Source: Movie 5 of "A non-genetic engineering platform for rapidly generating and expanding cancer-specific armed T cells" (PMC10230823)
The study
The authors culture human peripheral blood mononuclear cells with IL-2 and a bispecific antibody. One end binds CD3 on T cells and the other binds PSMA, a prostate cancer surface antigen. They test how T cells carrying the antibody on their surface ("BsAb-armed") behave with cancer cells, using four antibody structures.

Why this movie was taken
It is one of a set comparing T cells armed with each structure, or cultured with the conventional anti-CD3 antibody OKT3, on PSMA-positive LNCaP or on PC-3 prostate cancer cells. Here the T cells carry the hole-knob structure (two different antibody halves paired through their Fc parts) and the targets are LNCaP. Cancer cells were plated in 96-well plates; 24 h later T cells were added at 2 per cancer cell, at 37 °C. Single greyscale transmitted-light panel, no fluorescent markers. Methods state one image every 5 min for 10 h; no clock or scale bar is visible. The file's last frame looks the same as its first, so it may return to the start.

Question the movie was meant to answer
How do the armed T cells move and interact with the LNCaP cells, and does the state of the cancer cells change over time?

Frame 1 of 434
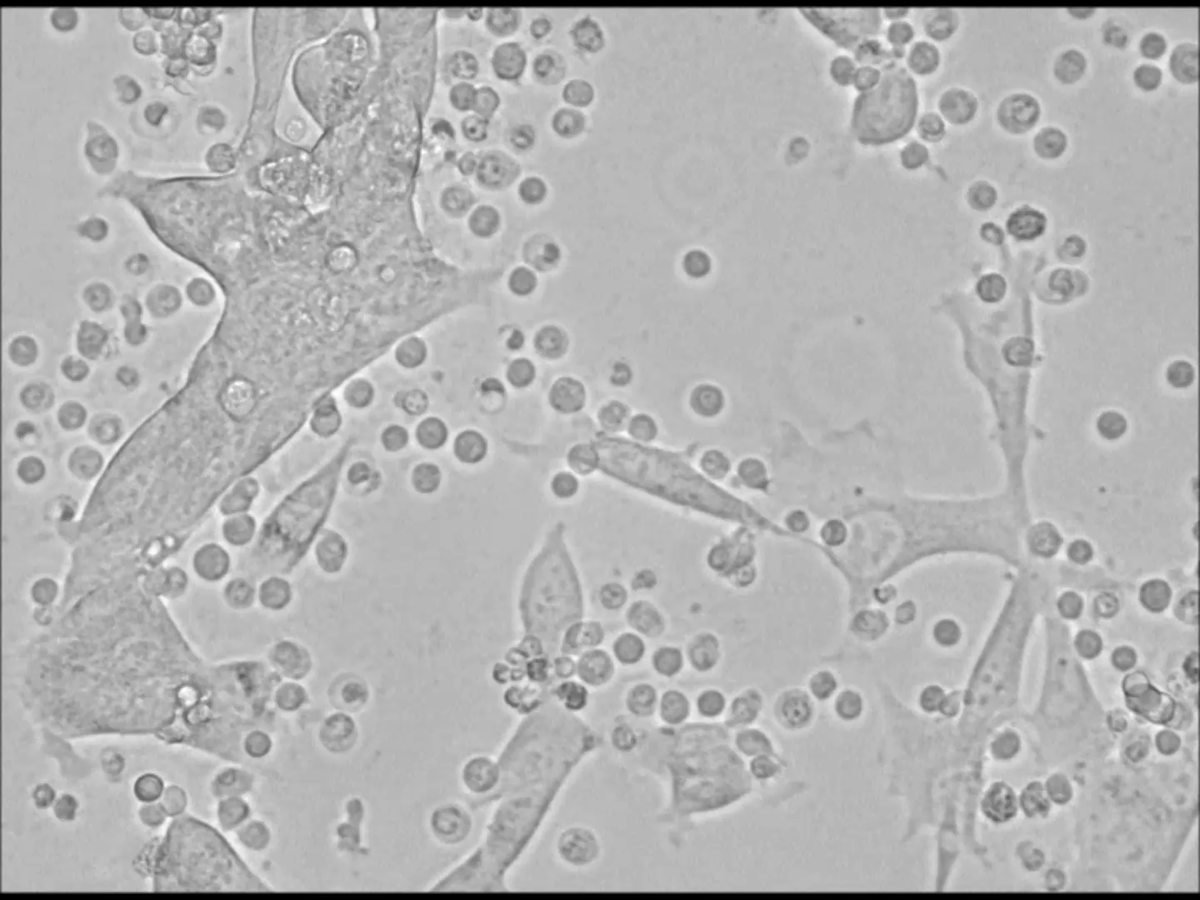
Two human cell populations share this well: adherent LNCaP prostate cancer cells, which carry PSMA, and much smaller lymphocytes armed with a CD3×PSMA bispecific antibody. The antibody's anti-CD3 half holds it on the T cell, leaving the other half free to grip PSMA. In other work, such a bridge clusters CD3, triggers T cell receptor signalling without a matching peptide–MHC, and builds an immune synapse where perforin and granzymes are released. The movie tests whether T cells find targets, stay on them, and change their condition.

At this point the cancer cells look largely intact: they remain flattened and anchored, some joined into a broad multicellular strand and others drawn into spindles with long, thin processes. The lymphocytes are mostly round, and many lie free on the substrate, so they are not visibly polarised for crawling. Others already touch cancer cell margins, and a tight cluster of small granular bodies sits against the end of one spindle-shaped cell; these could be engaged T cells, dying cells or both. Contact alone does not show a synapse, and without a death or activation marker, killing must be judged from later retraction, rounding, blebbing or detachment. A few lymphocytes with condensed or uneven contents may already be unhealthy.

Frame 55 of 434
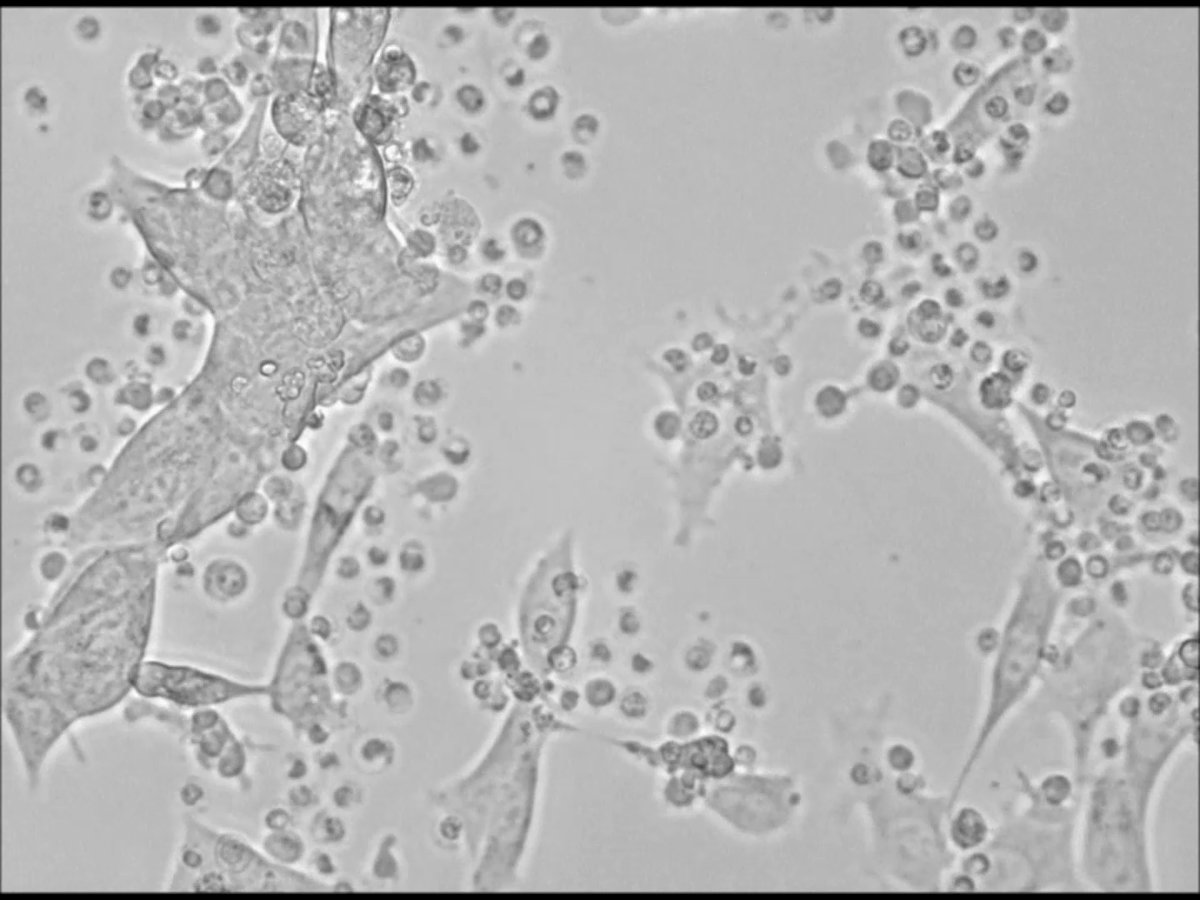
The armed lymphocytes are now gathering on the cancer cells, most clearly on the loose network opposite the broad strand. The first scattered contacts there have become dense groups along cell bodies and processes, while the open substrate between has largely emptied. Antibody-PSMA adhesion probably retains T cells that wander into targets; signals from engaged cells or T cell-T cell adhesion could add to this. Free lymphocytes also look smaller and darker on one side, perhaps by condensing or changing shape, and few elongate as crawling cells do.

The targets respond unevenly. In the network, the upper cell withdraws a long process and rounds into a blebbed ball within the first 5 min, with few lymphocytes on it; the central spindle contracts some 15 min later. Both then spread again beneath lymphocytes, so early rounding is reversible and need not mean killing. Lower down, another spread cell narrows, and a compact dark clump forms beside a smooth, pale cell body, which fits early, local killing.

The broad strand stays anchored, though rounded, granular bodies crowd its upper part. The swollen, pale, granular cell beside it drifted in already swollen, so it probably lost its membrane elsewhere and does not report killing in the strand.

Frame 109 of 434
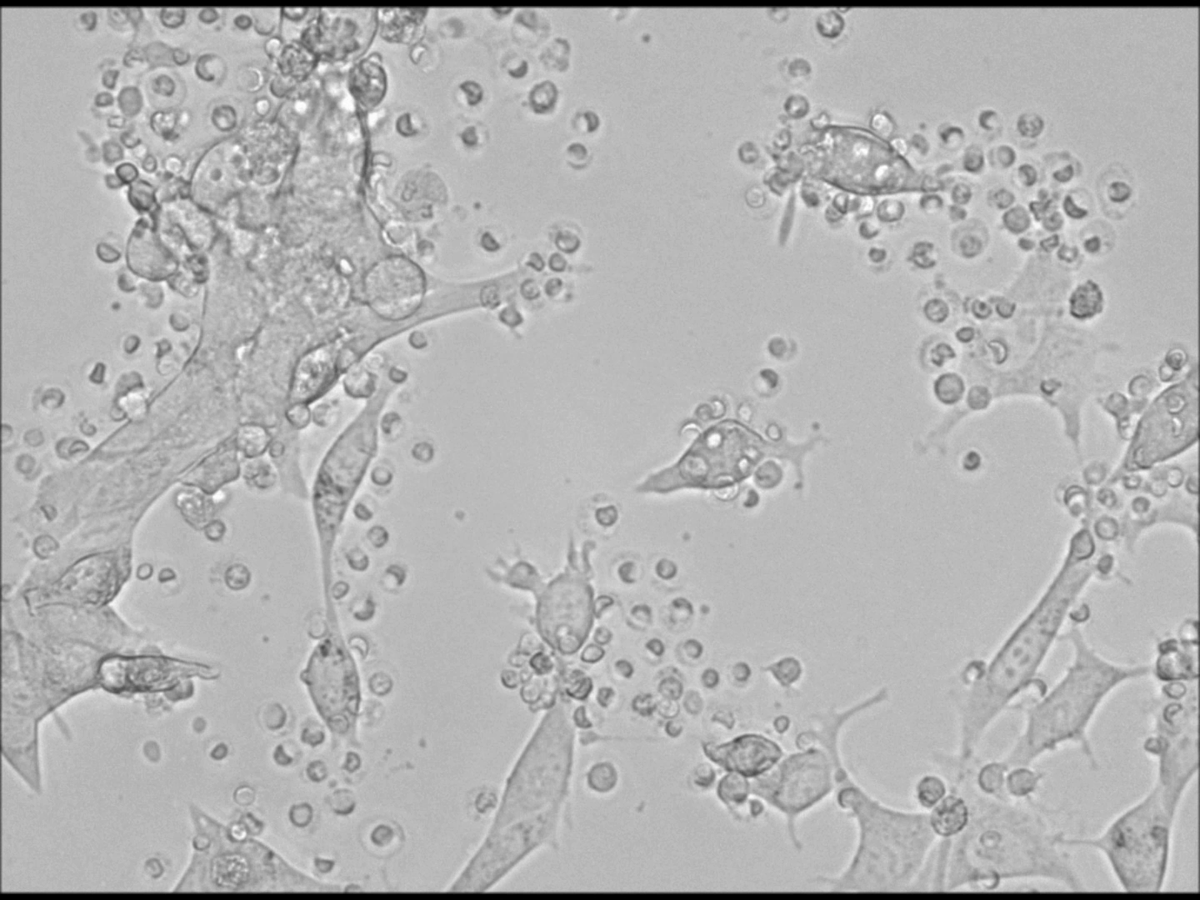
The armed T cells now hold their targets while several LNCaP cells lose their spread shape, so damage is moving from isolated cells into the broad strand. The strand's upper outer corner first pulls in and rounds into a ball, which later turns irregular and lumpy. A pale balloon then swells from the opposite margin, and a cell on the lower edge thickens and contracts. Rounding followed by ballooning fits cytotoxic attack, with cytoskeletal collapse and then perforin-related membrane failure, but no marker confirms this. The granular ghost beside the strand persists without recovering, supporting its reading as a dead cell.

The central cell, still carrying lymphocytes, shrinks to a thick wedge with round, vacuole-like bodies. Another target in the loose network sends out radiating spikes around its lymphocyte cluster, then contracts similarly. A focus shift sharpens these interiors, so only the shape changes are secure. Other LNCaP cells stay spread or extend processes, so killing remains uneven.

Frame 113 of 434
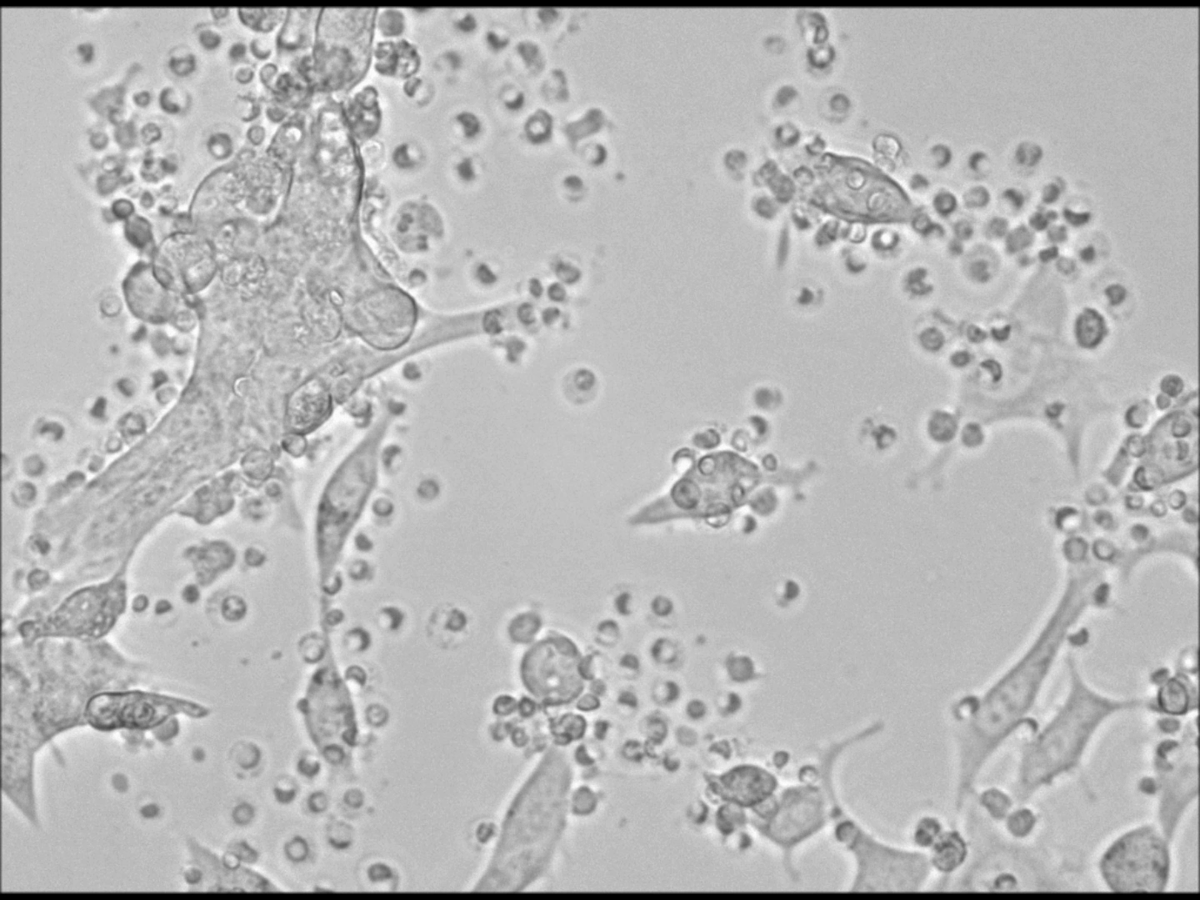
Two more LNCaP cells have given up their adhesion and rounded, both within about 5 min. The cell that had been sending out spikes beside its lymphocyte cluster, below the central target, is now a smooth-edged ball without those spikes, and an angular cell at the edge of the lower network has drawn in its corners in the same way. Loss of focal adhesions with cortical contraction would produce this. T cell attack is plausible for the first, but either could be rounding for mitosis, and re-spreading or blebbing should tell them apart.

At the strand's upper outer corner, two smooth swellings now stand out, and the pale balloon on the opposite margin has a broader, less circular outline. The central target keeps its lymphocytes and its round inclusions despite another focus change, so these are probably real structures, either vacuoles or overlying T cells. The neighbouring spindles remain anchored.

Such rapid rounding points to active contraction of the cortex once adhesions let go, rather than slow failure of the cell.

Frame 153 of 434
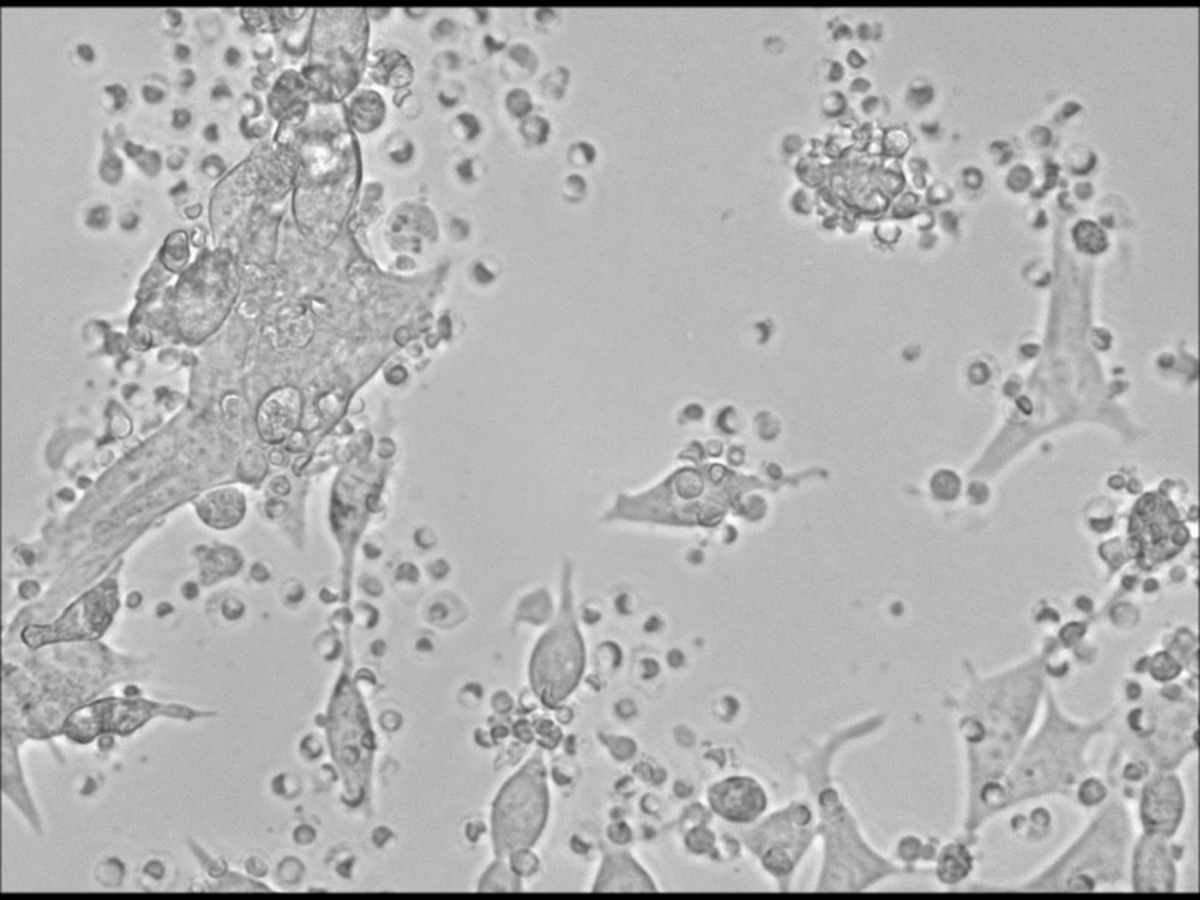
The armed T cells bring down two more LNCaP cells, while other targets recover or even divide. The upper isolated spindle draws in its tapered ends as lymphocytes pack around it; its interior fills with round bodies, and it ends as a lumpy, compact mass. The target at the edge of the right-hand network holds its spread shape longer, then contracts rapidly into a dark, blebbed clump. Probably granzyme-driven contraction and blebbing underlie both. The spread, three-cornered cell between them carries only a few T cells and stays anchored, so proximity alone is not enough.

The two balls noted earlier now separate. The lower-edge one becomes two adjoining cells, indicating mitosis. The one below the central target elongates into a single teardrop with a new process, so its rounding was reversible despite attached lymphocytes. The central target also persists and flattens somewhat.

In the strand, the pale balloon disappears as the adjacent long process retracts, while the swellings on the outer side become a granular clump, consistent with continuing death there.

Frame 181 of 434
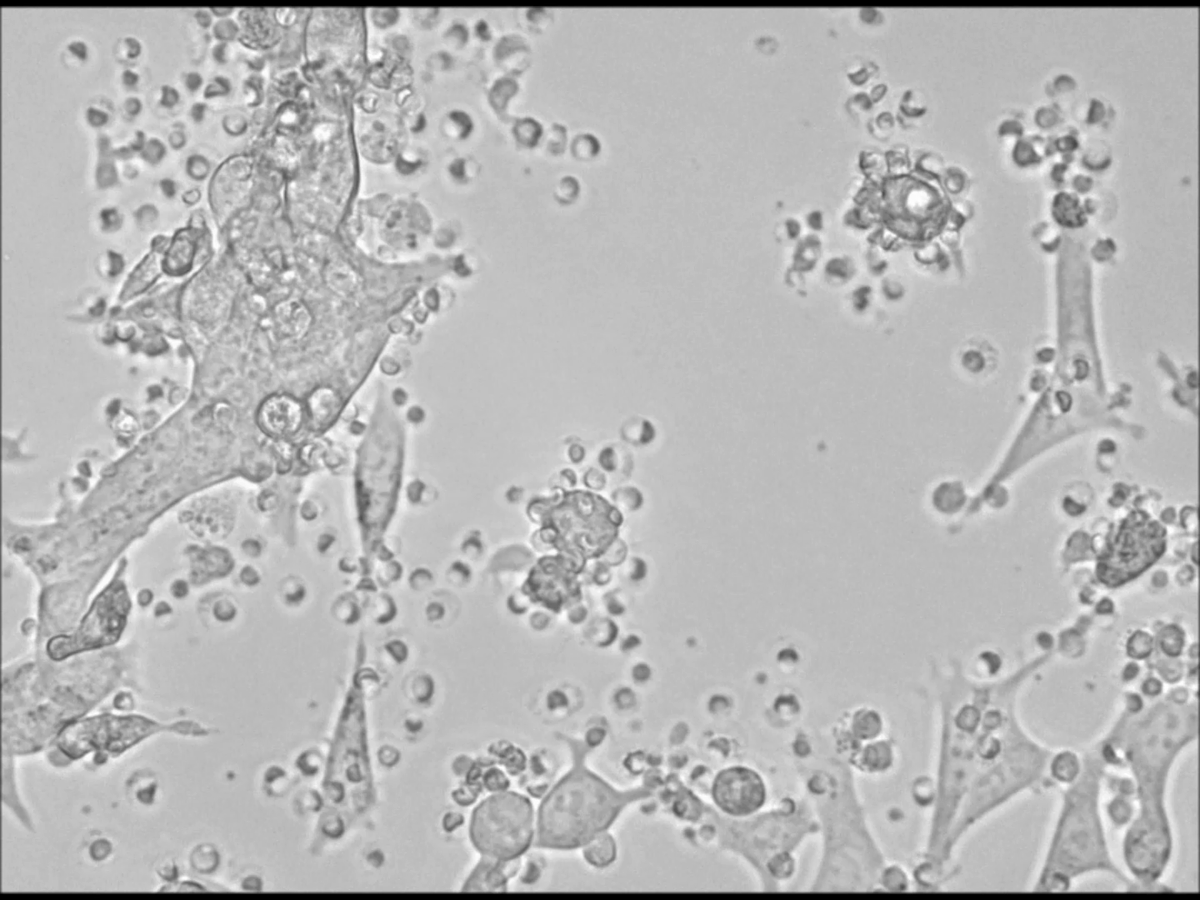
The armed T cells now bring down the two neighbours that had held out longest. The central target pulls in both pointed ends, rounds up and becomes a lumpy, granular ball ringed by lymphocytes. The teardrop cell below follows: its process shortens, then its smooth surface quickly breaks into blebs and it shrinks to a dark clump against the first. Its earlier recovery was therefore only temporary. Granzyme- and caspase-driven contraction would explain this sequence, and delayed collapse may reflect damage accumulating over several T cell contacts.

Near the lower network, two other LNCaP cells also round, but stay smooth; one re-extends processes without dividing, so rounding alone is not death. Under the strand, a rounded body turns into a pale, granular ghost, fitting membrane failure. Much of the swollen mass on the strand's outer side flattens back into the sheet, so my reading of death there was too strong. The three-cornered cell narrows but remains anchored.

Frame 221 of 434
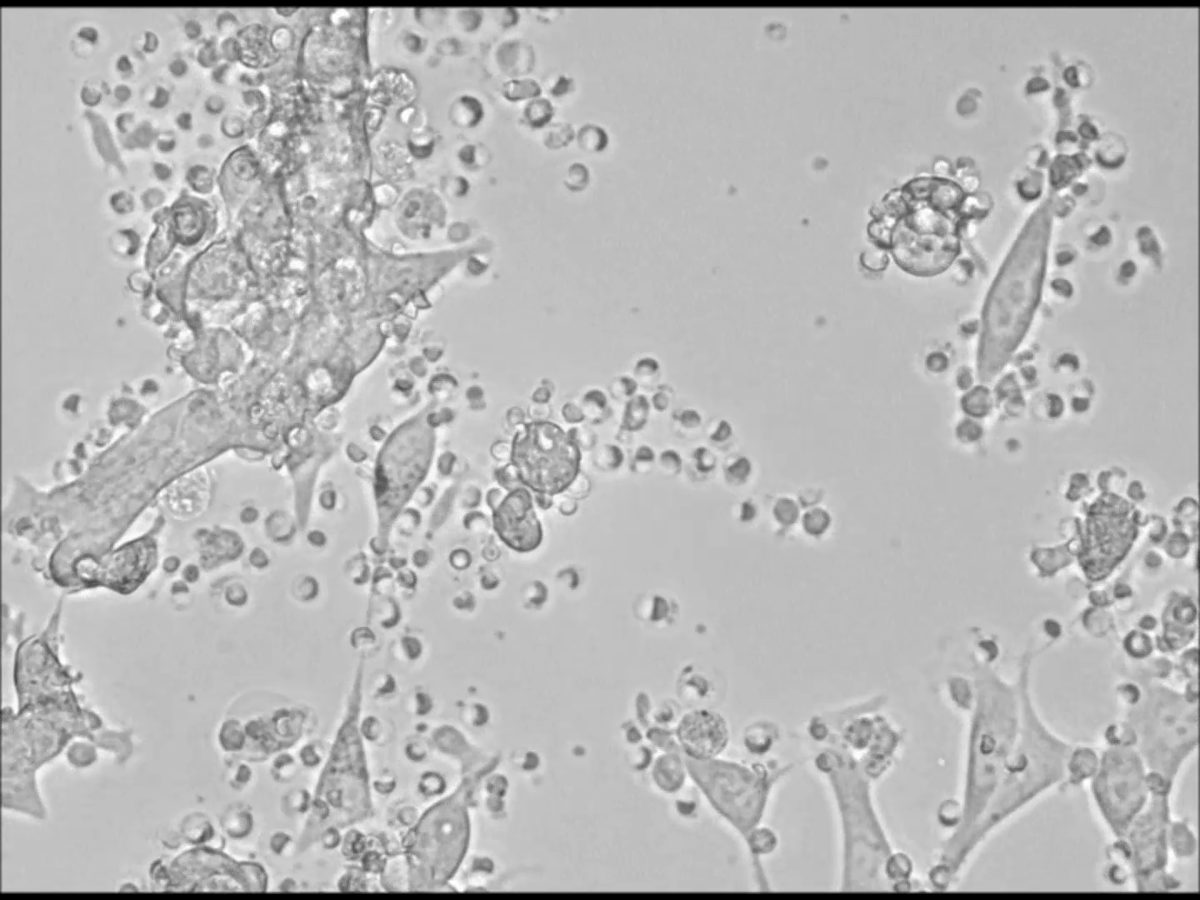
The armed T cells' damage now moves from contraction to membrane failure. The collapsed upper spindle swells pale, smooth balloons from its dark mass, and the central pair lose their lumpy outlines and become rounder, with pale vacuoles. Water entry through failing membranes, as in secondary necrosis, probably explains this. The pair also shifts position, so it is loosely attached.

In the lower network, the compact dark clump that formed under lymphocytes in the first 75 min has since rounded, and within one 5-min interval it becomes a pale granular ghost. That cell therefore took about 3.7 h to go from collapse to membrane failure, which supports death rather than division. The re-extending smooth cell keeps its shape, while the smooth ball beside it passes to the field edge, so its fate is unknown. A round body on the strand's lower margin also turns granular. The upper strand breaks up into rounded, lumpy cells, partly accentuated by focus, and its lower end separates from the neighbouring sheet. A contracted cell there is replaced nearby by a balloon holding dark bodies, probably its remains.

The three-cornered cell draws in its side corners but survives as a smooth spindle. Lymphocytes near the upper corpse shift toward the central pair, by crawling or in a current.

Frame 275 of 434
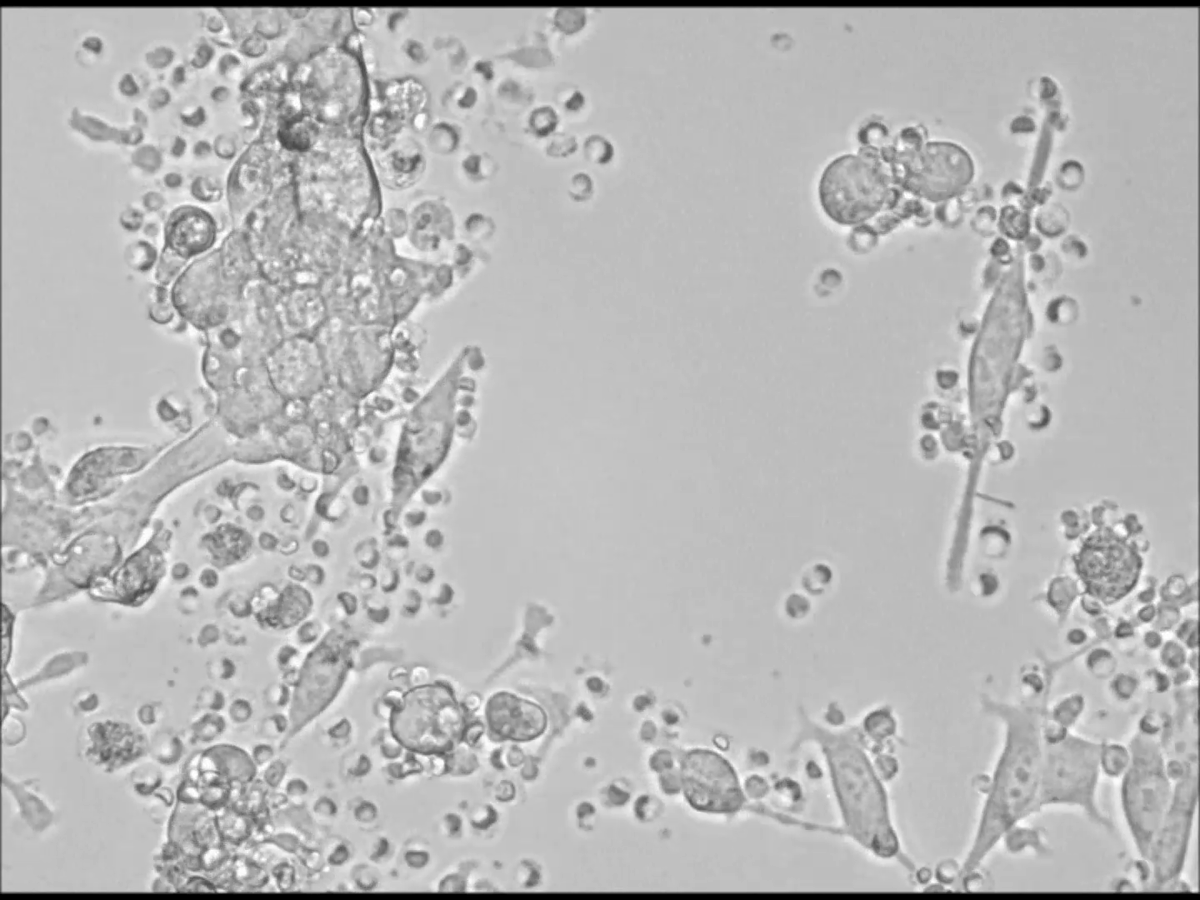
The armed T cells' dead targets now lose membrane integrity and anchorage, while the strand draws together under stress. The upper corpse's blisters enlarge into two smooth balloons either side of a dark remnant, fitting continued water entry. The central pair slides toward the lower network, most abruptly late in the interval, and swings side by side with lymphocytes still attached. A dark, granular corpse inside a pale envelope also crosses the gap and settles in the lymphocyte field within about 10 min, which no dead cell could do by crawling. Dead cells are therefore carried by flow, and a current becomes more likely for the earlier lymphocyte shift. The right-hand collapsed target rounds into a granular ball.

In the strand, the spike facing the gap retracts, the sheet bunches into rounded lobes and its lower arm narrows as a neighbouring cell separates. Probably substrate adhesion fails before cell-cell junctions do, leaving cortical tension to gather the cells; this alone does not show that they are dead. The balloon below loses its pale envelope, leaving a dark, granular remnant.

The formerly three-cornered spindle instead extends long processes from both ends despite attached lymphocytes, so it retains active cytoskeleton and adhesion.

